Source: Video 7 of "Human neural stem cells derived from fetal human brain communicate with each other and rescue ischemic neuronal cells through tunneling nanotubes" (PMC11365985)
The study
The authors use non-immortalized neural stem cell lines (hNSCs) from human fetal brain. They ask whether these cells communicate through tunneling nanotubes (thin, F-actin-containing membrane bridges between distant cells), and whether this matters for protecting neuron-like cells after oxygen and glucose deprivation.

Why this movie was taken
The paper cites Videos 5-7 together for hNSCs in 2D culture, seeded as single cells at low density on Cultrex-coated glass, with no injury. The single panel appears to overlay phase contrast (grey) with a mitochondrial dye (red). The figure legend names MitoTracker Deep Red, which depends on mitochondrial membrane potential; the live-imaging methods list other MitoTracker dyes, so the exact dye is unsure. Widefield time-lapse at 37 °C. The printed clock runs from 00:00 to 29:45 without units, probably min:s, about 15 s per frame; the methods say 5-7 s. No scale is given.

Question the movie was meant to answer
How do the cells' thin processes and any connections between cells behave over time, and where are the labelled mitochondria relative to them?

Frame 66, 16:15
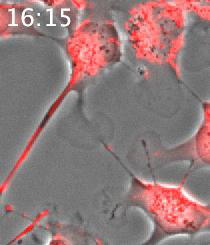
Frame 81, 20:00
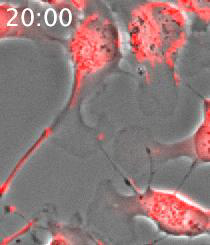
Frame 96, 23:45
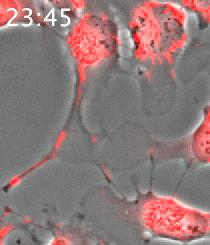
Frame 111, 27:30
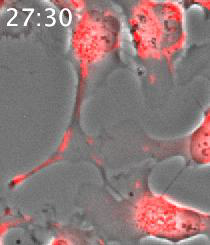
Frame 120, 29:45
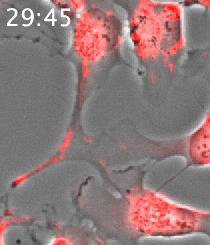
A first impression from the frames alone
Two labelled bodies from the lower cell, minutes apart, both stop at the same junction short of the upper soma. Seen: the first body reaches the veil margin at about 17:00-18:45, rounds up and stays in that region until 29:45. The second separates from the lower cell at about 21:15-21:45, nears the same margin by 27:30 and makes no further net progress. Neither joins the upper cell's mitochondria. Inference: the strand may be two abutting processes with a closed junction, or a place where the microtubule or actin track ends, rather than one open tube. Cargo would then queue at the barrier. A later pause before entry is also possible because the movie ends.

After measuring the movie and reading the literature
Two mitochondria stop apart near a spreading veil
In one recording, two labelled mitochondria-like bodies from one neural stem cell slowed as each reached the moving edge of the next cell's thin veil, but they ended about 11 µm apart, so a single fixed barrier at which both wait is not shown.

What cannot be tested comes first. Whether the strand is open or closed needs membrane, cytoskeletal or diffusion markers, or electron microscopy; none exists for this recording. The count is two bodies on one strand between one pair of cells.

Both bodies are real and appear in the separate red channel, Video 6. The first emerges at frames 24-27, later climbs the strand and rounds up by frame 78. The second is free by frames 84-86, advances 18 µm by frame 105 and then nets only 1.9 µm by frame 119, or 1.3-3.6 µm with other end frames. Neither is seen to join the upper cell's mitochondria, although the first comes within 5.3 µm of them.

The claim of one shared stopping point fails: 0 of 2 bodies stop at a common fixed site. Their late positions are 11 µm apart, and the second stays at least 10 µm from the first one's stop. The upper cell's veil is still spreading. Its margin moves about 5 µm outward between frames 76 and 92, so that in projection the first body lies 6-10 µm inside while the second sits on the margin. A queue at one closed door would need both bodies on the same side of that door and close to it.

Some measurements go the other way. The first body was at the margin as it stood at frames 72-74, so both slowed on reaching a moving margin. Its late stop is genuine: the median two-minute displacement was 1.3 µm, against 3.1 µm early and 4.4 µm during travel. The early pause, about 4.5 minutes at 6.7-8.1 µm from the soma edge, is a pause only relative to its moving parent cell. Nor did the first body ever cross the second one's stop in image coordinates; it came no closer than 8 µm. Slowing linked to the veil edge, for instance where a track thins out, therefore remains open at about 20%. I favour intermittent transport on a moving strand beneath a spreading veil at about 60%, and a closed junction at about 8%. Which cell's cytoplasm holds the first body is unknown.

No other field gave an interpretable repeat. Fig. 4B shows this recording and follows the first body as travel through nanotubes, without discussing its end point. Supplementary Fig. 1 shows only fixed F-actin and nestin. Closed tips are discussed in the source and seen in neuronal nanotubes by electron microscopy in PMC6341166. The shared-barrier finding is not shown. By itself, this movie does not show delivery to the upper soma either.

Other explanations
(1) Track ends, or becomes sparse, at the veil transition: about 20%. For: 2 of 2 slowed on reaching the current margin; body 1 rounded there. Against: they ended 11 µm apart. No cytoskeletal label, so untested.
(2) One closed or abutting membrane junction with queuing: about 8%. For: 0 of 2 joined the upper cell's mitochondria; closed and invaginated tips are known; a junction could move with the cells. Against: body 2 halts 10 µm short of body 1, with no visible boundary shared by both. Decisive tests cannot be run.
(3) Body 1 left in a lower-cell process that was covered, broken or retracted: about 10%. For: from frames 84-88 no strand is resolved between body 1 and the margin. Against: low contrast under a lamella looks the same.
(4) Artefact (compression, drift, bleaching): about 2%. Against: both bodies are in the separate red channel and body 1 stays detectable, though its peak varies between 51 and 96.

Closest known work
PMC11365985 (opened): the source, same event shown as transport; the stops are not described in the passages read.
PMC6341166 (opened), nearest on mechanism: neuronal TNT contact sites may be open, closed or invaginated and mitochondria travel inside. Same: the idea that an end can be closed. Different: ultrastructure, and no stalled cargo in the passages read.
PMC10598779 (opened, passages only): mitochondria moving in glioma TNTs; no stop described there.
PMC4710989 and PMC5651011 (not opened): open, closed or gap-junction-bearing tubes.
Left as new: only that 2 of 2 bodies in one recording slowed at a moving veil edge, with cause unknown. My searches found no report of two mitochondria queuing at a TNT junction, and this movie does not show one.

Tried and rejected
Overlay tracking lost body 2; the first gap script failed for it too; both were redone from the red-only channel. My first draft called the early and late stillness of body 1 similar; a check contradicts this in image coordinates, and the early pause is now claimed only relative to the moving soma. Videos 5 and 6 were rejected as replicates, Videos 8-9 as a clean repeat. Strand continuity beneath the veil was not quantified. The margin depth has no proper noise estimate (the printed SD includes structured background); it rests on agreement across columns (IQR 0-3 px).

